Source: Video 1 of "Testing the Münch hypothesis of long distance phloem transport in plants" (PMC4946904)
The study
The authors measure, in intact morning glory vines (Ipomoea nil), the quantities that govern flow in the sugar-conducting sieve tubes of the phloem (tube geometry, sap velocity, viscosity and pressure), to test whether they fit pressure-driven flow.

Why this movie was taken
It illustrates the method for measuring turgor pressure inside a sieve tube in the living plant. Cortical tissue over the main vein of a source leaf was sliced away by hand to expose sieve tubes, and the site was covered with a salt medium. A phloem-mobile fluorescent dye (carboxyfluorescein diacetate or esculin; which one is not stated for this movie) was loaded into the leaf about 5 cm upstream. The bright green strand is a sieve tube carrying the dye; it contains a sieve plate. The thin tapered tool is a pico gauge, a micro-capillary pressure probe with a water phase and filling oil; pressure is worked out from the oil-water interface. Single view, fluorescence microscopy, real time; no clock or scale bar. The opening title is an overlay.

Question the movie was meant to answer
What happens in the gauge and in the sieve tube when the probe is brought to the tube, and can the reading be assigned to that tube?

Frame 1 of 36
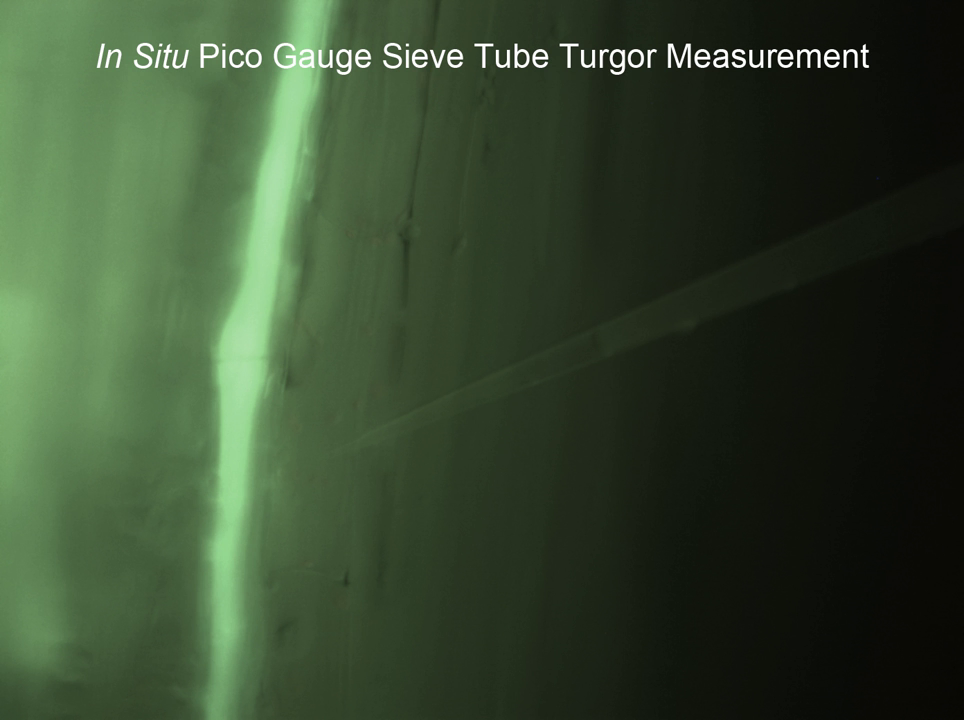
The sieve tube here is a file of living, enucleate cells joined end to end through perforated sieve plates, carrying sugar out of a source leaf. In the pressure-flow model, sugar loaded in the leaf draws in water by osmosis, and the resulting turgor drives sap toward sinks where sugar is unloaded. That turgor is what the pico gauge is meant to read: once its tip opens into the lumen, sap pressure should push water into the capillary and compress the filling oil until the pressures match.

At this moment the tube appears intact and filled with sap. The phloem-mobile dye, loaded about 5 cm upstream, fills it as a continuous strand with no visible leak, so this tube has been connected to the loading site, although one still frame cannot show that sap is moving now. The strand bulges slightly where a faint line crosses it, probably the sieve plate. Elongated neighbouring cells hold much less dye; the diffuse glow on the far side is probably out-of-focus labelled phloem. The gauge tip ends among these dim cells, apparently short of the tube, and no dye is evident inside it. A faint step in the shaft may be the oil-water interface, the baseline before impalement.

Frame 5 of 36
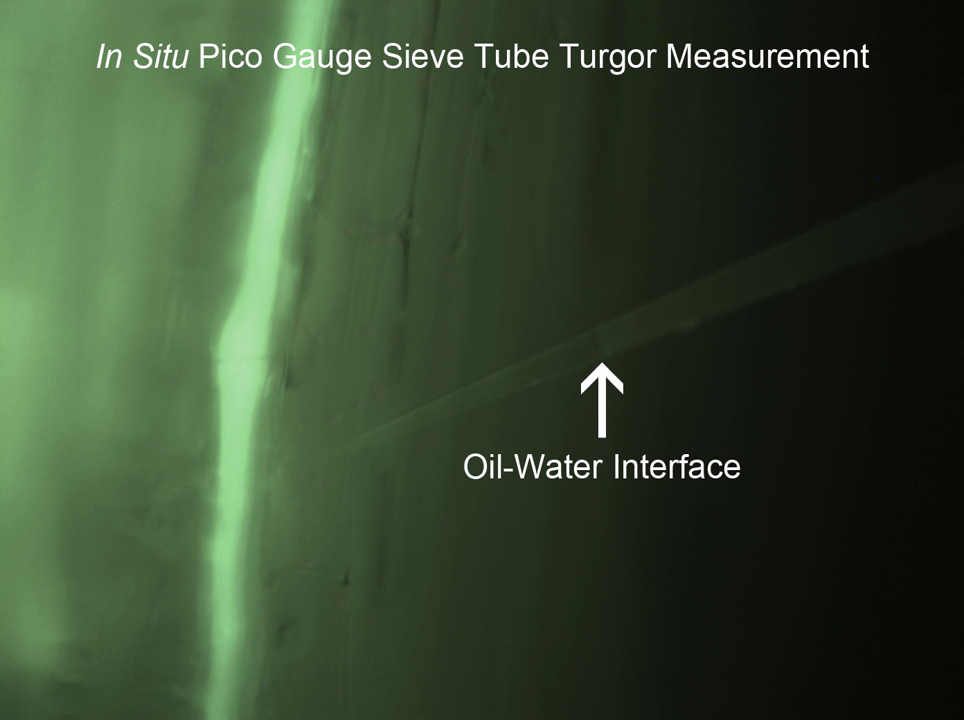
The sieve tube is still intact and dye-filled, but nothing can be said about its behaviour over this interval, because the frames repeat one held picture while a label is added. The unchanged strand and the unmoved interface are therefore not a record of steady turgor, steady dye or a stable gauge.

The label does confirm that the faint step noted earlier is the oil-water interface, with water toward the tip and oil behind. The oil is the pressure sensor: if the tip opened into a turgid lumen, sap should push the water phase back and compress the oil, moving the interface away from the tip. The dim cells near the tip are probably turgid too, so impaling one of them should also shift it. In this single picture the tip ends short of the labelled tube and no dye is evident in the capillary, so the gauge has most likely not yet sampled the sieve element. Whether it lies in the bathing medium or is plugged must wait for moving frames.

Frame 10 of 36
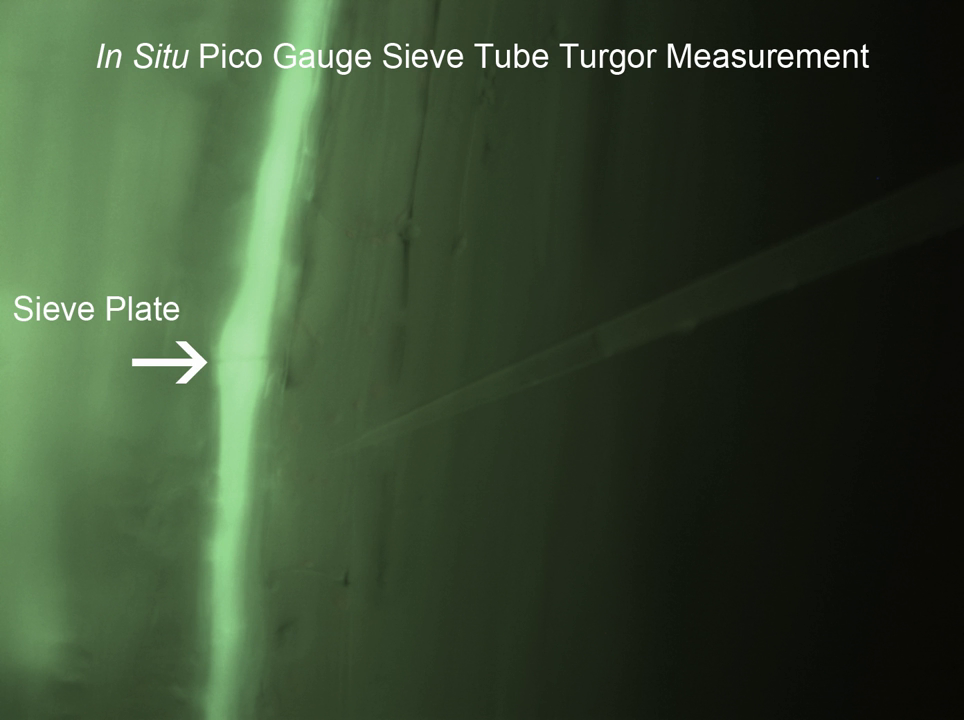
The two sieve elements on view meet at a shared end wall: the new label confirms that the faint line across the bulge is the sieve plate. The picture itself is still the held one, so this interval adds anatomy but no evidence that the tube or the gauge stayed steady.

Dye fills the strand on both sides of the plate, so it probably passed through the pores from one element to the next. Both sides are close to the camera's brightness ceiling, however, so a modest step in dye across the plate would be hidden. In other wounded sieve tubes, phloem proteins can seal pores quickly, and callose does so over a longer time (PMC3700381). Filling of both elements suggests that slicing away the cortex did not seal this plate before the dye arrived, but a later blockage could leave the same picture. If the pores are open, the gauge, whose tip is aimed at the element just past the plate, would sample a connected tube rather than one isolated cell.

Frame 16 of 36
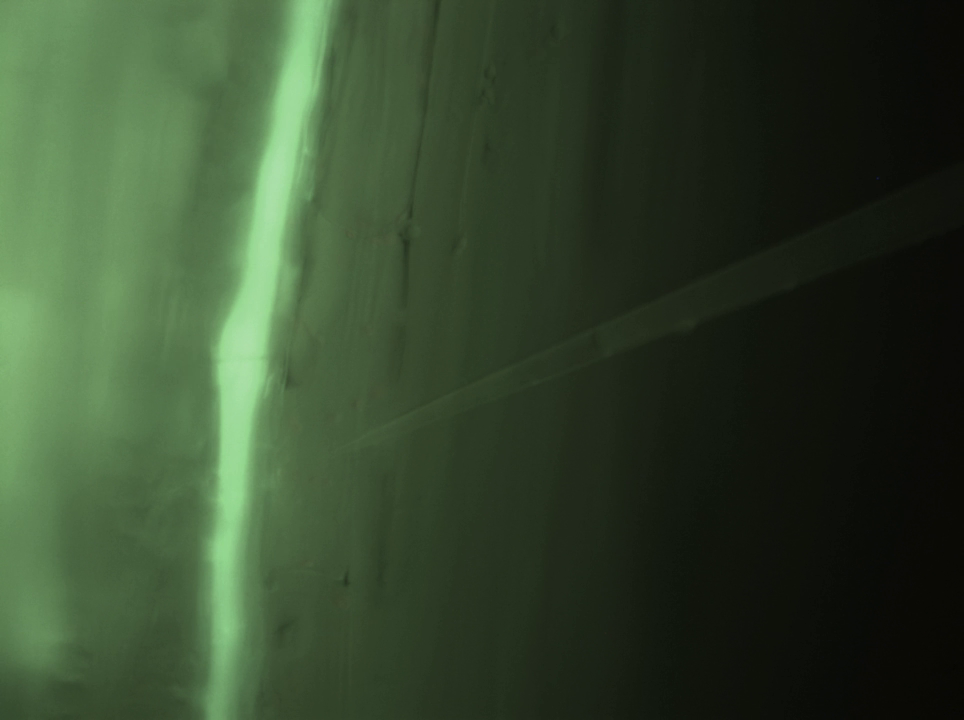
The sieve tube is still unbreached as live recording resumes at the end of this interval: both elements hold dye on either side of the sieve plate, with no leak into neighbouring cells, so the plasma membrane is probably an intact barrier around the sap. The gauge tip ends short of the tube and the oil-water interface sits where the held picture showed it.

Only the last frame is new; the ones before it repeat the still. The match between the two shows only that the gauge is in its starting state, so there is not yet a real baseline over time. Such a baseline, with the tip outside the tube and the interface fixed relative to the glass, would be needed before any later shift could be credited to cell pressure. Dye filling alone cannot reveal whether sap is flowing or stalled.

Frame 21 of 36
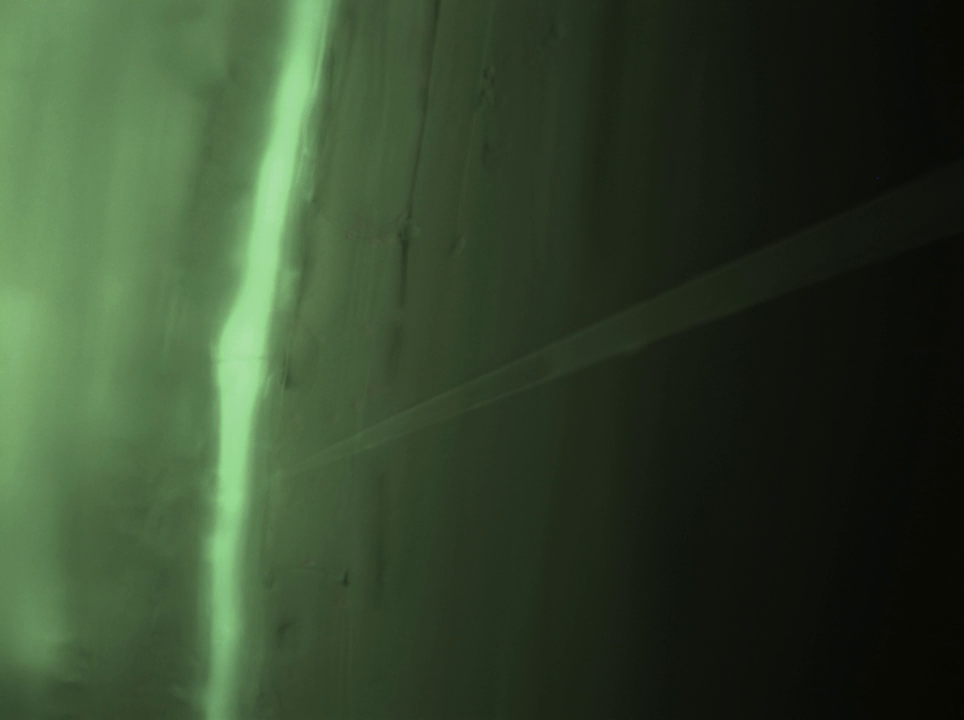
The sieve tube is still closed to the gauge, although the operator has now advanced the tip almost to its flank, just past the sieve plate. The probe first sat still for about two frames with the interface fixed relative to the glass, which gives a short genuine baseline, and then moved. No dent, leak or dye entering the capillary appears beside the tip, so the wall and plasma membrane have probably not been pierced. The strand does dim by a few percent, but this begins before the tip arrives, so bleaching of the dye under illumination is more likely than loss of sap.

The oil-water interface has travelled toward the tube by nearly the same distance as a small bump on the shaft, and any lag is within the blur of the moving probe. It was carried along with the glass, and the oil has not clearly been compressed. The tip crossed the region of the dim cells without a clear pressure signal, so it probably slid over them through the medium, or a plug hid their turgor. The thin companion or parenchyma cells that probably border the tube remain possible alternative targets.

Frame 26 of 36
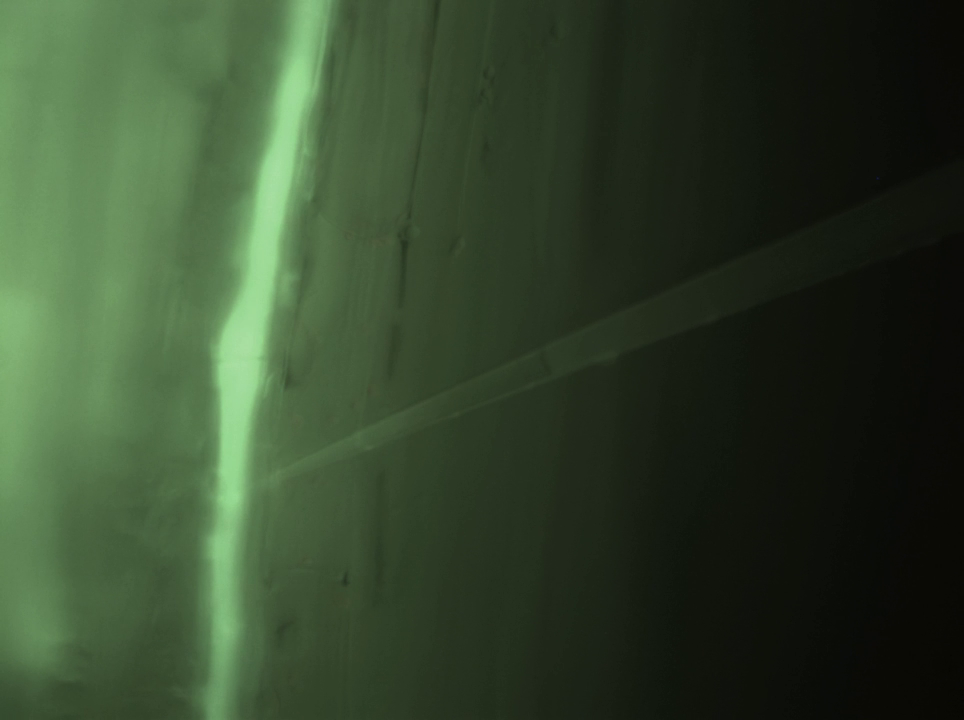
The gauge has very probably been impaled into the labelled sieve element just past the sieve plate, and turgor has pushed its sap into the capillary. As the tip made its last short advance, fluorescence abruptly filled about the first third of the water column within one frame. It then fell to about half near the tip and began to appear further up the shaft, as expected if a brief pulse of sap entered and then spread into the gauge's water.

The glass moved toward the tube while the interface stayed nearly in place, so it shifted back relative to the glass by about a tenth of the water column's length, then stopped. Most of this step coincided with the dye. A smaller part, about a quarter, came one frame earlier, so first contact with the wall or an unlabelled neighbour may have contributed. The volume given up by the oil roughly matches that of the stretch that lit up, which favours bulk inflow over dye sticking to the glass.

That volume is only a few percent of the visible strand. The tube does not collapse, and its slow dimming continues at no faster a pace than before contact, so there is no sign of drainage. A leak around the tip could add to the signal, and slower plugging of the plate or tip cannot be excluded.

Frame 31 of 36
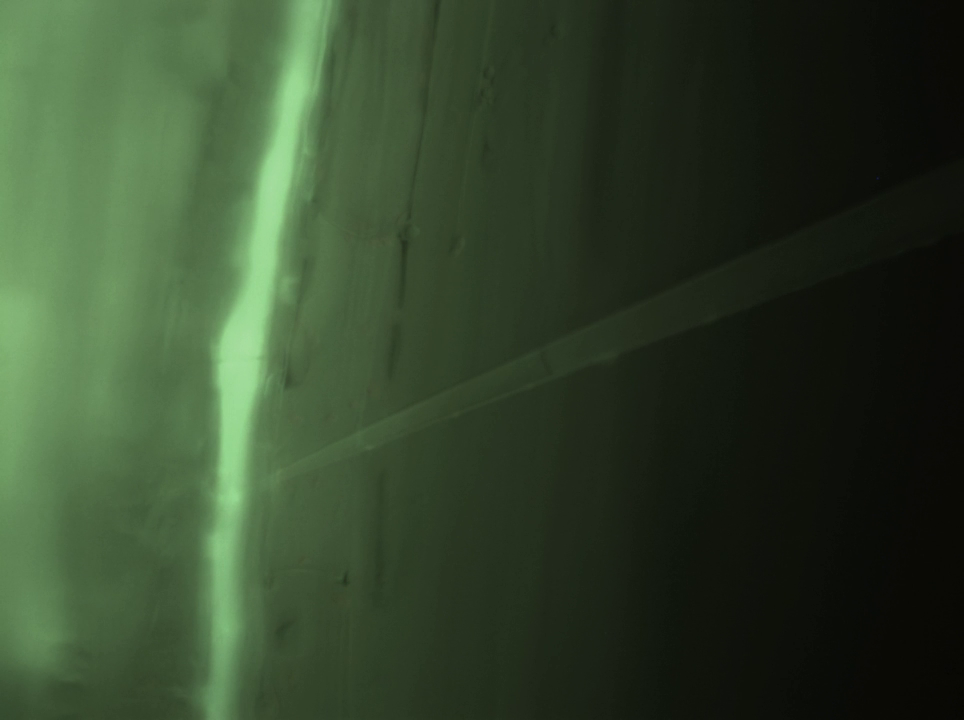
The sieve element and the gauge appear to have settled at a pressure balance, while the dye already inside the capillary goes on spreading. The oil-water interface has kept its place relative to the bump on the glass, so there is no measurable net inflow, as expected once the compressed oil pushes back as hard as the tube's turgor. Over the same frames the glow near the tip falls by about a quarter, while the glow close to the oil nearly doubles. Dye is thus redistributing through a water column that is not moving, most simply by diffusion or mixing.

The labelled strand stays continuous across the sieve plate, with no spreading leak at the puncture, and the wall and membrane have probably sealed around the glass. The strand dims by a few percent, continuing the slow fade that began before contact, so bleaching explains this better than sap loss. If the plate pores are open, neighbouring elements would also replace the little sap lost and buffer the pressure.

A tip plugged after the first inflow could trap the same reading, so the plateau alone does not prove a live connection. A prompt return of the interface to baseline on withdrawal would argue against a plug.

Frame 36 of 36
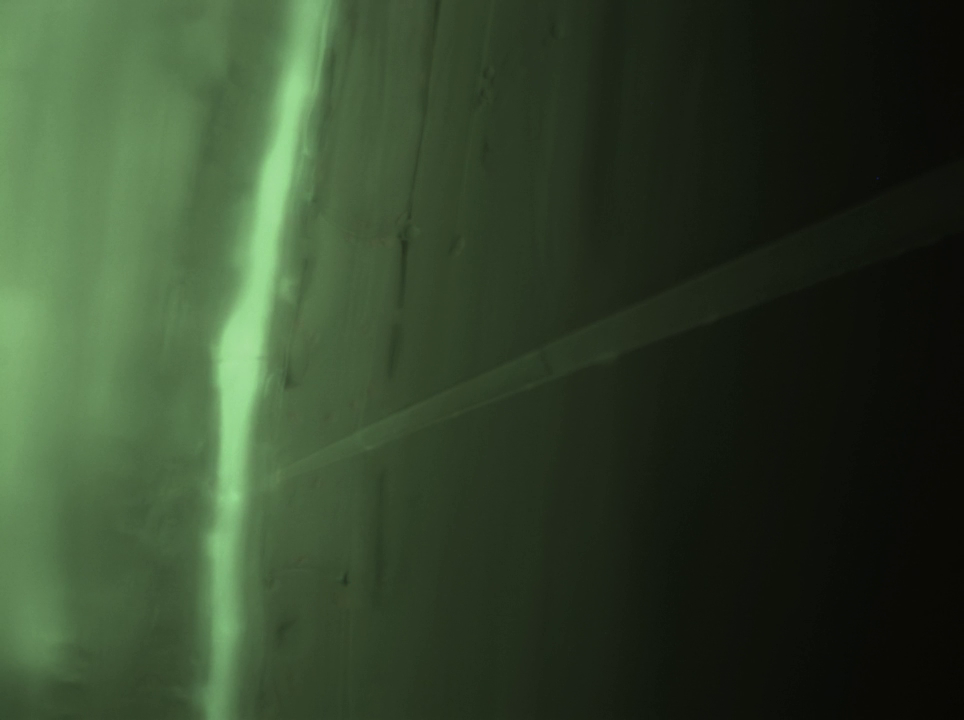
The sieve element and gauge have nearly reached a steady state, and the pressure balance appears to have held to the end of the movie. The interface keeps its place relative to the bump on the glass, which argues against a fast leak around the tip or a collapse of turgor. Dye in the water column has almost stopped redistributing, with the glow near the tip and near the oil now nearly level over time. The strand stays continuous across the sieve plate and keeps fading slowly without speeding up, so puncture has not visibly drained either element. A brighter spot in the strand in line with the tip was already outlined before contact, so it does not locate the tip inside the lumen. Slow sealing of plate pores or continued flow past the tip would both be invisible here.

The reading can reasonably be assigned to this tube, because dye entered the gauge and most of the interface shift came together when the tip reached it. The live connection remains less certain: the movie ends without withdrawal, so a plug trapping the pressure is not ruled out. One tube's turgor also cannot test the Münch hypothesis; that needs the source-to-sink pressure difference compared with the tube's resistance to flow.

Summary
A sieve tube is a file of living cells joined through sieve plates. In the pressure-flow model, sugar loading in the leaf draws in water osmotically, and the resulting turgor drives sap toward sinks. The movie has no clock, so times are frame numbers.

Frames 1–15 are one held picture with labels added, so they show the anatomy and the gauge's starting state but nothing over time. Live recording starts at frame 16. The gauge stayed still until frame 18, then advanced, and by frame 21 the tip had nearly reached the labelled tube, with the interface travelling almost entirely with the glass. Between frames 22 and 23 the tip made its last advance, dye filled about the first third of the water column, and the interface shifted back relative to the glass, about a tenth of the column's length in all. From then to frame 36 the interface held, as expected if oil pressure balanced turgor, while dye faded near the tip and spread toward the oil, levelling off by about frame 31. The strand stayed filled but faded slowly from frame 16 onward, before contact as well as after, probably by bleaching. Sap flow along the tube was never visible.

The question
The movie answers this partly, and fairly convincingly for assignment. The live baseline is short: frames 16–18 without motion, and 19–21 with the interface moving nearly in step with the glass. At frame 23 dye entered the gauge together with most of the interface shift. The displaced volume roughly matches the stretch of capillary that lit up, which favours bulk inflow of labelled sap from this sieve element over pressure from an unlabelled neighbour. About a quarter of the shift was present at frame 22, before dye was evident, so contact with the wall or a bordering cell may have contributed a little. The tip is hard to see inside the lumen, and a labelled companion cell or a leak around the tip cannot be fully excluded. Without withdrawal, a plug trapping the pressure also remains possible. No pressure value can be derived here without a scale and gauge calibration.

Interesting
First, inflow ended within about one frame and the interface then held, while dye kept redistributing inside the capillary. The tube may equilibrate quickly with the tiny gauge volume, or the tip may have plugged. I favour equilibration, with moderate confidence. Stepping the oil pressure up and down should move the interface reversibly if the connection is open; a probe of related design in rubber-tree bark was checked for blockage in a similar way (PMC5432816).

Second, neither sieve element visibly drained after puncture. The inflow amounted to only a few percent of the visible strand's volume, and the strand's fading did not speed up. The membrane probably sealed around the glass, perhaps with replenishment through open plate pores. I am confident that there was no gross drainage, but not of its cause, and near-ceiling brightness around the plate could hide small changes. Photobleaching the dye on either side of the plate would test continuing flow, and later callose staining would test pore sealing.

Third, dye stayed concentrated in the strand while flanking cells remained dim. This could reflect limited plasmodesmatal exchange with surrounding tissue, but dye choice, loading time and focus also matter; my confidence is low. Time-lapse confocal imaging with dyes of different size, plus markers for companion cells, could test it.

